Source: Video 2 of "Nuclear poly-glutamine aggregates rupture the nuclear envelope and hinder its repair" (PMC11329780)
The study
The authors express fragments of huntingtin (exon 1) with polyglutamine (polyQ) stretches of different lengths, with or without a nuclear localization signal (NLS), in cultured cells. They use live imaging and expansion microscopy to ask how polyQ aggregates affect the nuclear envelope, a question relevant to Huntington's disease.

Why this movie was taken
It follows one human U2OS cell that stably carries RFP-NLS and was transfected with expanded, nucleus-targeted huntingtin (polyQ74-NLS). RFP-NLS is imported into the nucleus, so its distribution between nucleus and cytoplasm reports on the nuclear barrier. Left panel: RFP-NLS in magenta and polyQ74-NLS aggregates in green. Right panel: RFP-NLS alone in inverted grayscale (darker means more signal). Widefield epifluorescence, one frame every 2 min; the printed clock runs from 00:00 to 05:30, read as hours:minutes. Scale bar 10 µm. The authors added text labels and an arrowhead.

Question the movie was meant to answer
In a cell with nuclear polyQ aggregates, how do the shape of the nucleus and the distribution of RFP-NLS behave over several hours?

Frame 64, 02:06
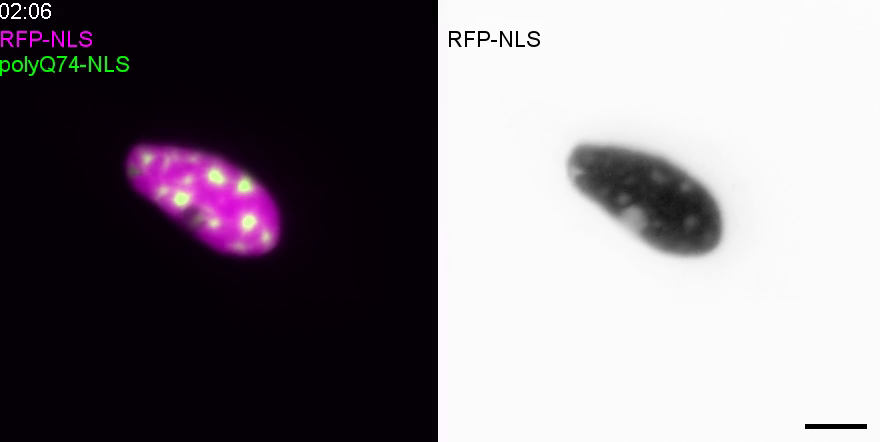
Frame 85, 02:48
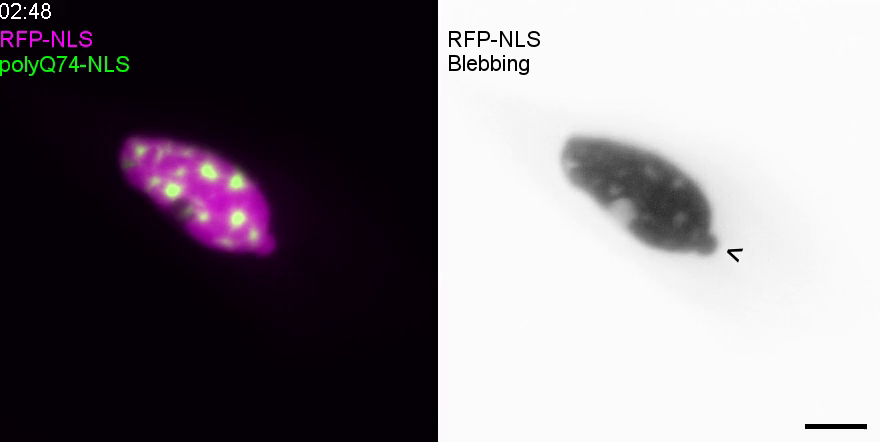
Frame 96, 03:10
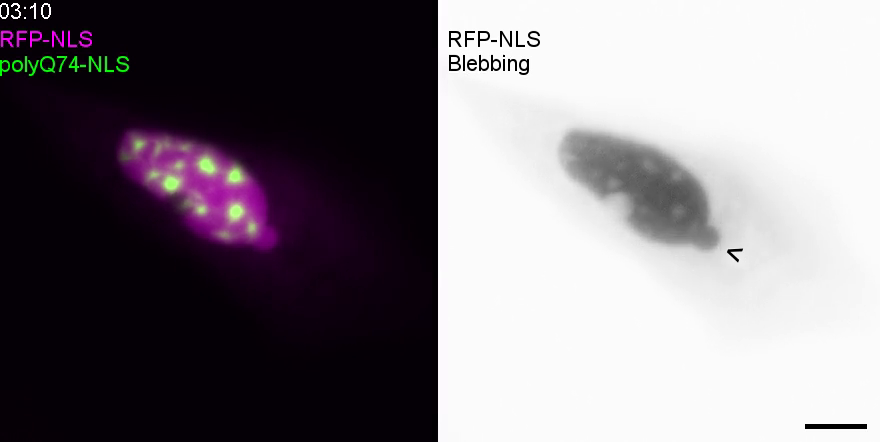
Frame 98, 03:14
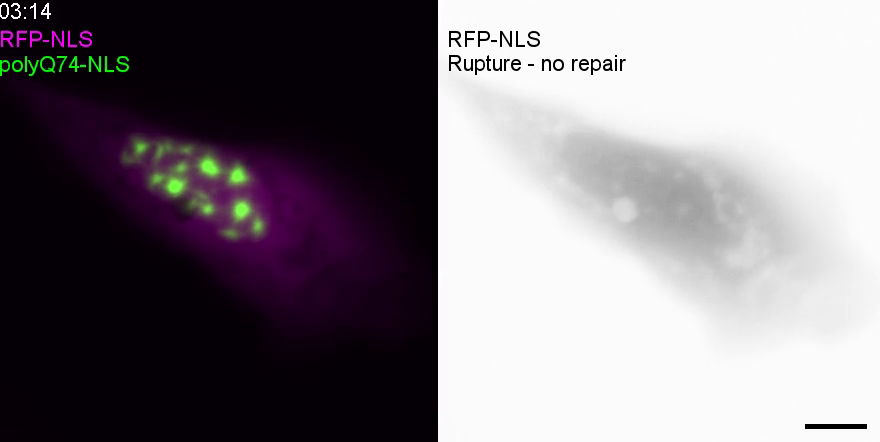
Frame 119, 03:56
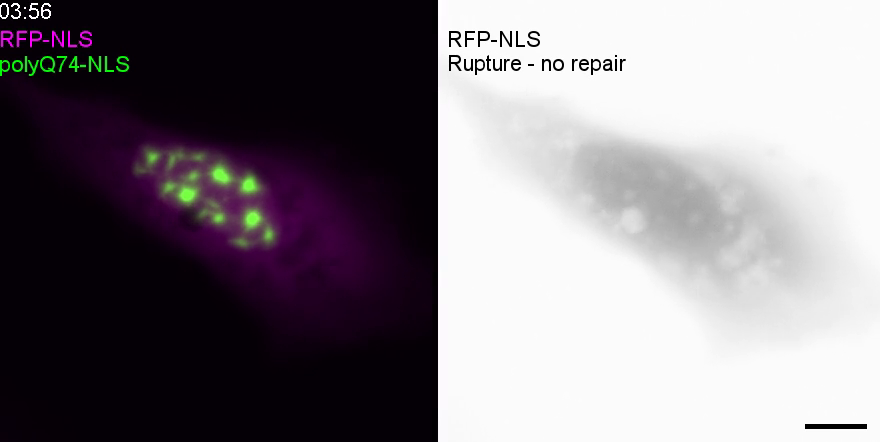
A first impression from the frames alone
The nuclear barrier fails in two steps: about an hour of slow leakage, starting before any visible bleb, then a burst within about four minutes. Cytoplasmic RFP-NLS begins to rise around 02:12 while the broad pole is still smooth. The pole becomes angular by about 02:20, a bump appears only at about 02:30, and the nucleus pales steadily while the cell outline fills until 03:10. By 03:14 the remaining contrast has collapsed. Rupture is usually described as a sudden loss from an intact or blebbed nucleus, so a long pre-bleb leak is unexpected. Inference: a small opening, leaky or damaged pores, or declining import could come first, and the bleb might form at an already weakened site. A small bleb hidden above or below the nucleus is the main alternative.

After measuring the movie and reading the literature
Nucleus leaks slowly before it bursts
In one cell with huntingtin clumps in its nucleus, a nuclear marker leaked out slowly for about an hour, first on the side where a small bulge then appeared, before most of what remained escaped within four minutes; two other filmed cells did not do this.

The slow leak followed by a burst is seen in 1 of 3 cells measured; two other cells lost the marker abruptly. What caused the slow phase is untested: this movie has no 3D view, exposed-DNA marker, pore marker or import measurement.

After registration on the aggregates, nuclear and cytoplasmic RFP-NLS are steady for about two hours. Cytoplasmic signal rises from about 02:06-02:12, and nuclear signal starts to fall at about the same time. By 03:10 about 47% of the eventual nuclear loss has happened; between 03:10 and 03:14 the core drops from 140 to 78. Regions outside the cell stay flat, and total in-frame fluorescence falls only about 4% while the cytoplasm gains most of what the nucleus loses. This is redistribution, not bleaching, blur or scaling.

The bleb timing needs correcting. The authors' arrowhead appears at 02:22 and the pole corners at about 02:18, so the leak leads the visible corner by only 6-10 minutes, and the clear bump by 18-20. Even that lead is not clean: the pole reads about one pixel further out already at frames 61-66. Most of the slow hour has a bleb present.

Normalised to each sector's final level, the early rise is 4-6% facing the future bleb and 1-3% opposite (frames 69-71). The first burst frame has the same polarity. A uniform decline of import would not readily predict this, so I infer a small opening, or an unresolved bleb, at that pole. Against it, the second acceleration at frames 80-85 is nearly unpolarised, and the dim sectors rest on one or two grey levels. A second site, or general decline including early cell death, could contribute.

The paper shows this cell in Fig. 1H and places rupture at 03:14, without describing the preceding hour. Its averages are normalised to three frames before rupture, which would mask a slow leak. Gradual losses are nevertheless plotted in Fig. S1C, K and L. Elsewhere, 20% of resolvable blebs follow a rupture (PMC13761373), weak sub-threshold ruptures have been proposed, and early envelope leakiness is known in apoptosis. What remains new is the measured order and polarity in one cell: a variant of known behaviour, not a new mechanism.

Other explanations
(1) A bleb or rupture already present but hidden above, below or under the resolution limit, so no true pre-bleb leak. This is one version of the best explanation, about 40% likely. For: the corner follows within 6-10 min, and the pole may shift by about 1 px even earlier. Against: no visible bump at frames 66-69. Needs 3D; not runnable here.
(2) Declining import, leaky pores or a dying cell: about 30%. For: gradual, unhealed loss; the second acceleration is nearly unpolarised; the paper finds mitochondrial potential loss before 13.5% of unhealed ruptures and shows such a cell (Fig. S1L). Against: early polarity and accelerating loss. No viability marker in this movie.
(3) A pale RFP-excluded body at the lower-left edge grows from about 32-67 px to about 400 px over frames 9-49 and might strain the envelope: about 10%. Against: the early excess is strongest near the other pole.
(4) Bleaching, focus, drift or display scaling: about 2%. Background flat, total nearly conserved.

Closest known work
Nearest: PMC13761373 (passages opened), NLS-GFP at 5-min intervals: over 80% of resolvable blebs form before rupture, 20% after one; 17% of blebs were unresolvable. Same: a minority leak first, then bleb. Differs: no polyQ, and the passages read describe no hour-long leak ending in a burst.
PMC4962089 (passages opened): rupture and recovery kinetics in lamin A/C-deficient cells; proposes additional weak, sub-threshold ruptures and simultaneous leakage. Differs: concerns recovery, not the time before rupture.
PMC7184752 (review, passages opened): early apoptotic envelope leakiness, and Bax-dependent nuclear bubbles that form and rupture. Differs: apoptotic stress.
PMC11329780 (source, opened): the same cell and gradual curves in Fig. S1.
Left as new: only the quantified sequence in one cell, slow leak polarised towards the later bleb, bleb growth, then burst.

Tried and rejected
Bleaching, focus, background drift: rejected by flat outside regions and near-conserved total.
Unregistered fixed patches: misleading because the nucleus drifts, replaced by registration.
Purely global import failure for the early phase: disfavoured by polarity, not excluded for the second acceleration.
Generality: not supported. V1 cytoplasm stays at 10-13 through the bleb-labelled frames (about 00:22-00:46) and jumps to 21-24 at frame 25; its core drifts 213 to 191 while measured area grows, with no cytoplasmic rise. V4 core is 209 at frame 27 and 129 at frame 28. Their cytoplasm was read as ring medians in whole grey levels, so a very small leak could be missed.
Not possible here: 3D, cGAS/BAF, pore or viability markers, import rate, raw-depth data.
Literature searches found no direct match, but cover only open titles and abstracts.

